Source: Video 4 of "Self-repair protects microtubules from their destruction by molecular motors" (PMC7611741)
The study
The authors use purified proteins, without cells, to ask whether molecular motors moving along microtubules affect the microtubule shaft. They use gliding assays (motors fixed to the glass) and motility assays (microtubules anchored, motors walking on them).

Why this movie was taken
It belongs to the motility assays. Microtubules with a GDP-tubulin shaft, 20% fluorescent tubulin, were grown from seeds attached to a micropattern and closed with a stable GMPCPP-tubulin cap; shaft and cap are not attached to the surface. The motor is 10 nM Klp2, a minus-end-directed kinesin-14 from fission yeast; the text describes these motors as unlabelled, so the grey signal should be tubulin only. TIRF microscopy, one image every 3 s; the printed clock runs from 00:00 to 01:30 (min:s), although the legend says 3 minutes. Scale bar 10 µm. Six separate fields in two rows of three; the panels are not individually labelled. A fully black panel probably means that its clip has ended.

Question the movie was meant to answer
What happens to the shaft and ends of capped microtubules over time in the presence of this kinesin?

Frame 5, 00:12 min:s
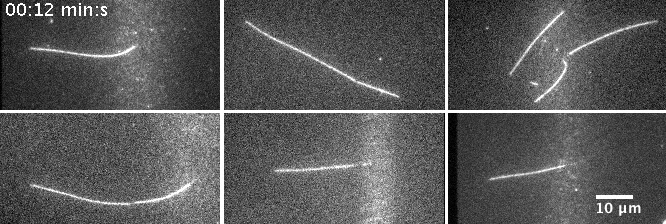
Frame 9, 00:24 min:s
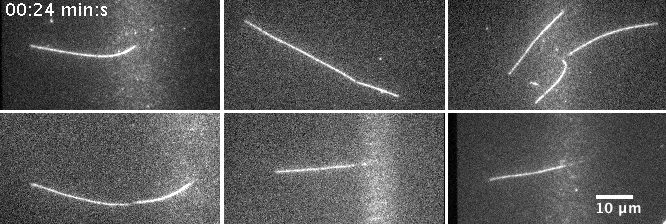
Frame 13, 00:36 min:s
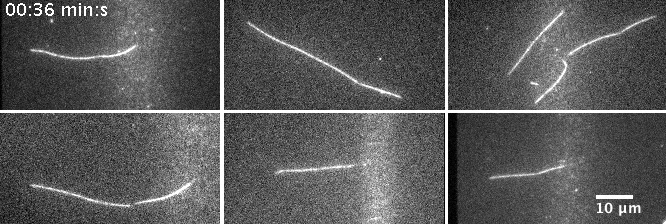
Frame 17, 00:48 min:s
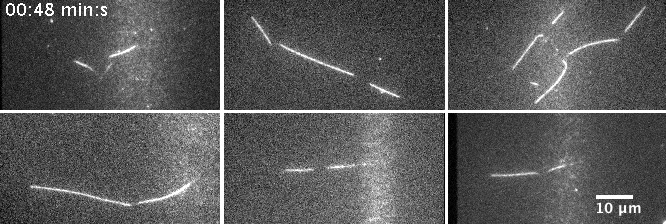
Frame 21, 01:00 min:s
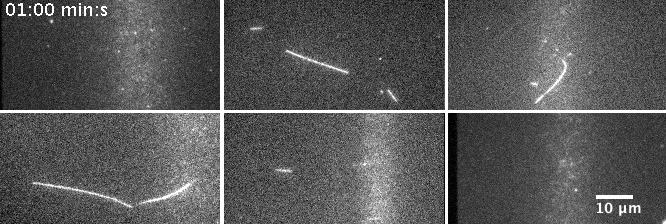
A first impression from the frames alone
A visible notch lasts about 50 s, then both flanking ends start retreating in the same interval. Seen: the narrow dim site is present from 00:12, sharpens to a corner from 00:30, and stays around 2 µm or less until about 01:03. Between 01:06 and 01:09 both faces begin to retreat together by several micrometres. Inference: onset at both faces together argues that a shared element, such as bridging protofilaments, was lost, rather than two independent catastrophes. It implies a long-lived damaged state that could in principle be repaired if tubulin were present. Other breaks here open within 3–6 s of the first gap, so this filament is the outlier.

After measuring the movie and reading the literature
Dim microtubule notch persists before both ends shrink
In 1 of 6 filmed microtubules that could be traced, a narrow dim spot lasted about 50 seconds before both new ends began shrinking within one 3-second frame of each other, a sequence whose parts the paper already shows.

First the limits: what joined the two halves was not seen, motor-free movies at this frame rate were not available, and the long deep notch is 1 of 6 traced microtubules.

The lower-left microtubule does what the first reader described. After four even frames, one site dims to half of the flanking shaft at 12 s, about a third by 24-27 s, and 0.14 by 57-60 s, with one unexplained rise to 0.64 at 30 s. The rest of the shaft does not fade, and no other traced shaft holds such a deep site. A corner grows from under 20° to 38°. The gap is about 1-2.4 µm until 63 s, 2.7 µm at 66 s and 8.4 µm at 69 s. Fast shrinkage starts at about 65 s on the left and 64-65 s on the right, a lag that one frame cannot resolve.

Two details need correcting. The right, pattern-side face creeps back at about 0.03 µm/s beforehand. And other breaks also have precursors, shallower ones, lasting 15 s or more.

A partly dismantled wall acting as a hinge is the likeliest reading, about 65%. Its main support is that faces which later lose about 1 µm/s hardly moved for most of a minute. Remaining light in the notch supports it in 14 of 18 frames at 1.3 px optical blur, but in 0 of 18 at 2.5 px, and simulated empty gaps can imitate it. Already severed but briefly stable ends therefore remain a real rival.

Simultaneous onset carries less weight than claimed. Any complete break of a GDP shaft without free tubulin exposes two unstable ends. In this movie 4 of 7 traced breaks clearly open on both sides in one interval, two are unclear, and one is staggered by about a frame. Synchrony marks separation; it does not name the linker.

In other movies, dynein movie 7 shows a gap for a few seconds before retreat on both sides and movie 5 a short-lived corner; neither has a long notch.

The source paper covers the core. It says most breaks follow a local loss of fluorescence, shows a dim site for 27 s before breakage in Fig. 2K, describes disassembly toward both ends in Fig. 3C, and marks bending before breakage in Fig. 1E. Protection and incorporation of free tubulin are Figs 4 and 5. Laser-damage work shows a similar dim, bent state that sometimes recovers. What remains is one lifetime, one lag and one possible creep: an illustration, not a new finding.

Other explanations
(1) Already severed, with both ends temporarily stable and held near each other by the viscous medium: about 22%. For: a loose fragment drifts only about 0-3 px per frame, and an empty gap fits all 18 frames at 2.5 px blur. Against: two stalls would have to end within about 3 s, which is one event, so weak. Untested: faster imaging.
(2) Motor cluster bridging two severed ends: about 8%. For: the paper suspects Klp2 aggregates. Motors unlabelled, so untestable here.
(3) A pre-existing lattice change or junction at the site, as the initiating cause: compatible with the main reading. For: pattern-side flank 11% brighter in frames 1-4. Against: other mid-shaft sites 0.97-1.10 without consistent direction. Sparse labelling alone makes shafts uneven (Supplementary Fig. 6).
(4) Bleaching, focus or display artefact: about 3%. Against: one site only, steady flanks, later breaks there.
(5) Two independent catastrophes by chance: about 2% (lag).

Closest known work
Nearest: PMC7611741 (source, opened): same precursor in Fig. 2K (about 27 s) and two-sided disassembly in Fig. 3C. Left as new: one lifetime of about 50 s, one lag measurement, and a possible one-sided creep, all n = 1.
PMC7280784 (Aher 2020, opened as passages): laser damage gives local dimming with or without bending; microtubules bent by more than 10° typically break, 18% straighten with free tubulin. Same intermediate and the repair idea; different cause.
PMC13159159 (2026, opened as passages): buckling-induced breaks are sudden, with no kinked intermediates seen; a contrast.
PMC13345139 (preprint, opened as passages): CLASP2 promotes repair of KIF5C damage; no notch lifetime in the passages read.

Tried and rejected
My earlier statement that all traced breaks open on both sides together: not upheld, 4 of 7 clear and 1 staggered. Residual light as proof of bridging: depends on blur and fails at 2.5 px. The fixed 'empty gap' fit in a check was on pooled frames and could confuse notch movement with residual light, so it was rerun per frame. Breaks at pre-existing brightness steps: no consistent step (the 1.88 value is contaminated by a filament end). First left-face onset fit spoiled by mis-traced frame 9, redone without it. Upper-right left-hand filament not usable. Literature searches gave nothing closer.

